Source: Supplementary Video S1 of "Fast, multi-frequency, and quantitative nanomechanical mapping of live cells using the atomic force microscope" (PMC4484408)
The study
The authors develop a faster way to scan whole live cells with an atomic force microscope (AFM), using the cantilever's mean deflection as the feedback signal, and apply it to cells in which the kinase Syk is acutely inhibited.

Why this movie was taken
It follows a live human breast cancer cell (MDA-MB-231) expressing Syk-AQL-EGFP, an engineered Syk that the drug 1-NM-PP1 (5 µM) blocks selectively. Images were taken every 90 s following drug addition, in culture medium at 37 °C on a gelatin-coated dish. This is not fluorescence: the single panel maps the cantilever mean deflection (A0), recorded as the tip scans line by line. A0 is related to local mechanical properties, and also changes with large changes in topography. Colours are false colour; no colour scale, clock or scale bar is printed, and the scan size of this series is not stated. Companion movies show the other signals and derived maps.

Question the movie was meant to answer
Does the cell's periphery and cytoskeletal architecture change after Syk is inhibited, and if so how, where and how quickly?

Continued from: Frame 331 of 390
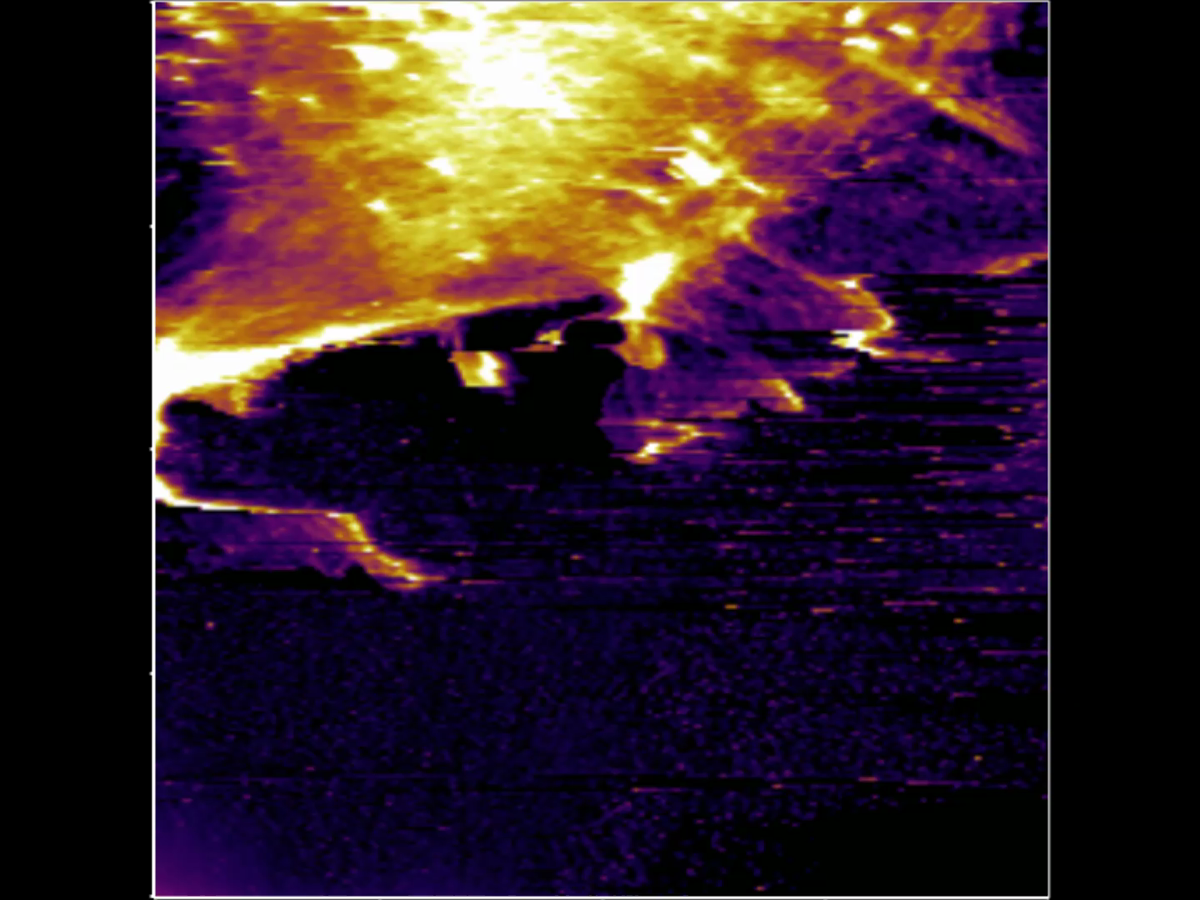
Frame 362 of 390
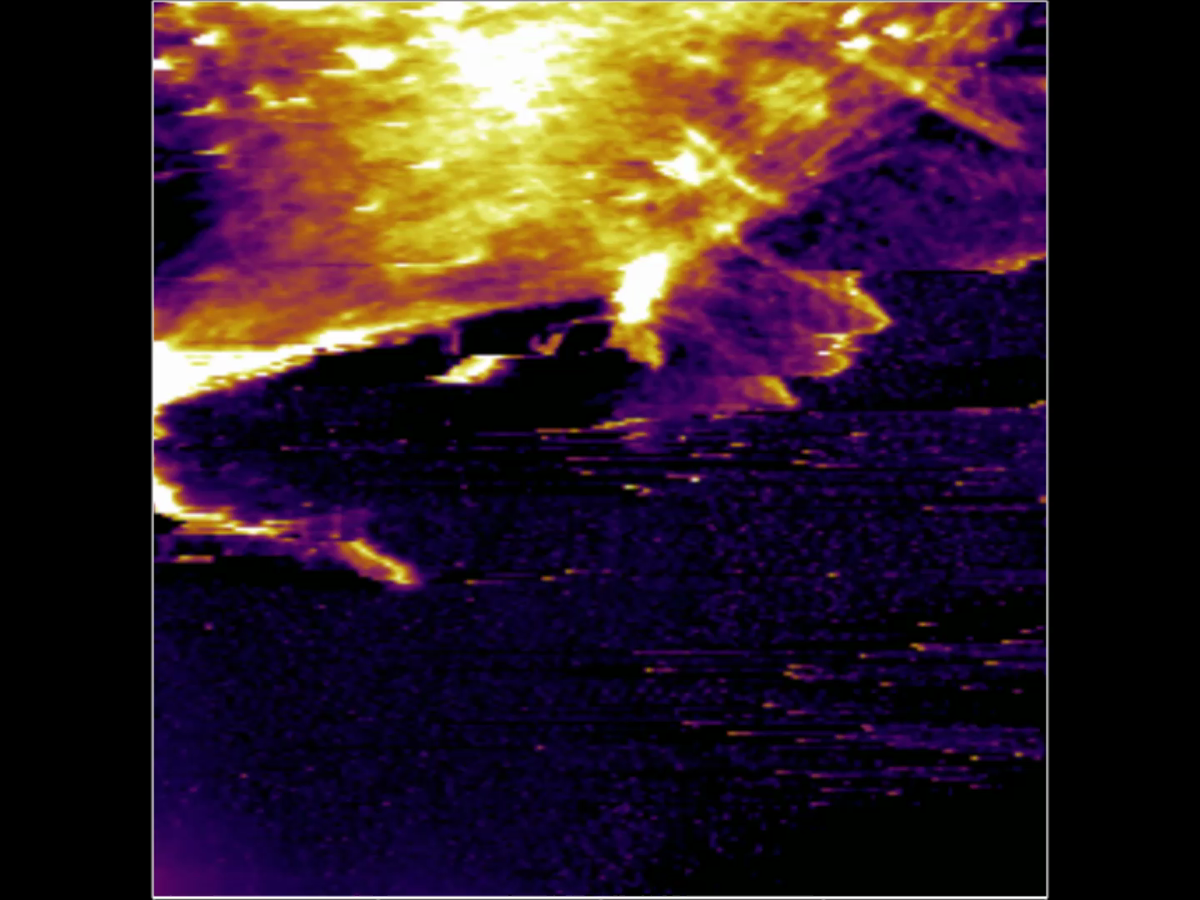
The cell body is now nearly holding its new edge while the abandoned periphery keeps eroding, so retraction has nearly stopped but detachment has not. In this one new scan, about 90 s, the smooth high-deflection margin stays put and loses only a small ragged fringe on its gap side. The lowest lobe of the fan-shaped sheet, beside the gap, shrinks to faint traces, so its attachment to the gelatin has probably failed. The tether that bent earlier persists, and its outermost point scarcely moves, so some anchorage there has probably survived. The outer line along the thinner stretch breaks into segments and loses most of the film beside it, although its far tip barely moves, probably still held by adhesions.

The fan persists, with fine fibres still converging on the body, and oblique strands beside the parallel fibres become sharper, so some actin bundles probably remain. The body's strongest deflection stays broadly similar, so its earlier decline has not continued. Remnants cut off along scan lines and the flap changing shape again strengthen the case for tip dragging; this late loss cannot be assigned to Syk inhibition alone.

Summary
A spread cell keeps its shape by balancing actin-driven protrusion, myosin pull and integrin anchorage to the gelatin. In this cell the balance shifted toward retraction. Each image lasts 30 frames. Times below count 90 s per scan from the first scan labelled with inhibitor (frame 31); the first image is probably a pre-drug baseline at an unstated interval before it. Companion modulus maps show one further scan between frames 271 and 301, which is counted here.

By the first labelled scan the broad margin had withdrawn and narrowed into a scalloped line, and by 1.5 min it had left spurs. Low-deflection pockets merged behind a marginal cable by about 4.5 min, then partly filled by 7.5 min, while the cable pulled away from anchored points. By 10.5 min part of the margin had jumped inward, drawing out tethers.

Between 10.5 and 12 min the cell body withdrew to a smooth, high-deflection edge. It left a gap, partly bare dish at once, and a thin, fibre-crossed sheet on the gelatin. From 15 to 18 min that edge largely held, although its apex beside the sheet crept inward, while some tethers failed and remnants eroded, probably helped by the tip. Deflection over the body was highest at 10.5–12 min, then partly declined, without a comparable change in the companion modulus. Dish particles stayed in register, so the edge movements are not drift.

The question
Yes, the periphery and its fibrous architecture change, but the movie only partly answers the question. Local retraction is visible within one or two scans (frames 1, 31, 61). Marginal separation and tether stretching follow (121, 181, 241), and the sharpest reorganisation takes one scan (271). Change is strongest at the free margin and uneven along it; some parallel fibres persist (362). The movie cannot show that Syk inhibition caused this: it has one cell, one probable baseline scan and no vehicle or drug-only control lacking engineered Syk. The companion movies show other signals from this same cell, not a control. A0 is also the feedback signal and mixes mechanics with relief, so it does not identify actin or measure stiffness, and tip damage may contribute, especially late.

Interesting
First, the large gap opened where low-deflection pockets had earlier lain behind the cable (121, 181, 271). The companion modulus map reads that band as stiff, as a thin layer over the dish would, so thinning may have set the line of failure. I am moderately sure of the location, less of the mechanism. LifeAct imaging with myosin inhibition, at different scan forces, would test it.

Second, the body's new edge was already smooth, arched and strongly deflecting one scan after withdrawal (271), and largely held until the end (362). It may be a contractile actin arc between anchors, though steep relief could mimic this; confidence is low. Height-corrected modulus maps, myosin imaging and laser cutting would help.

Third, spur tips barely moved during withdrawal while fibres fanned from them, then some gave way (241, 271, 331). Adhesions may outlast the actin linking them to the body, perhaps through slowed turnover. I am fairly sure of anchorage, unsure of Syk's role. Paxillin imaging with drug-resistant Syk and unscanned controls would test it.

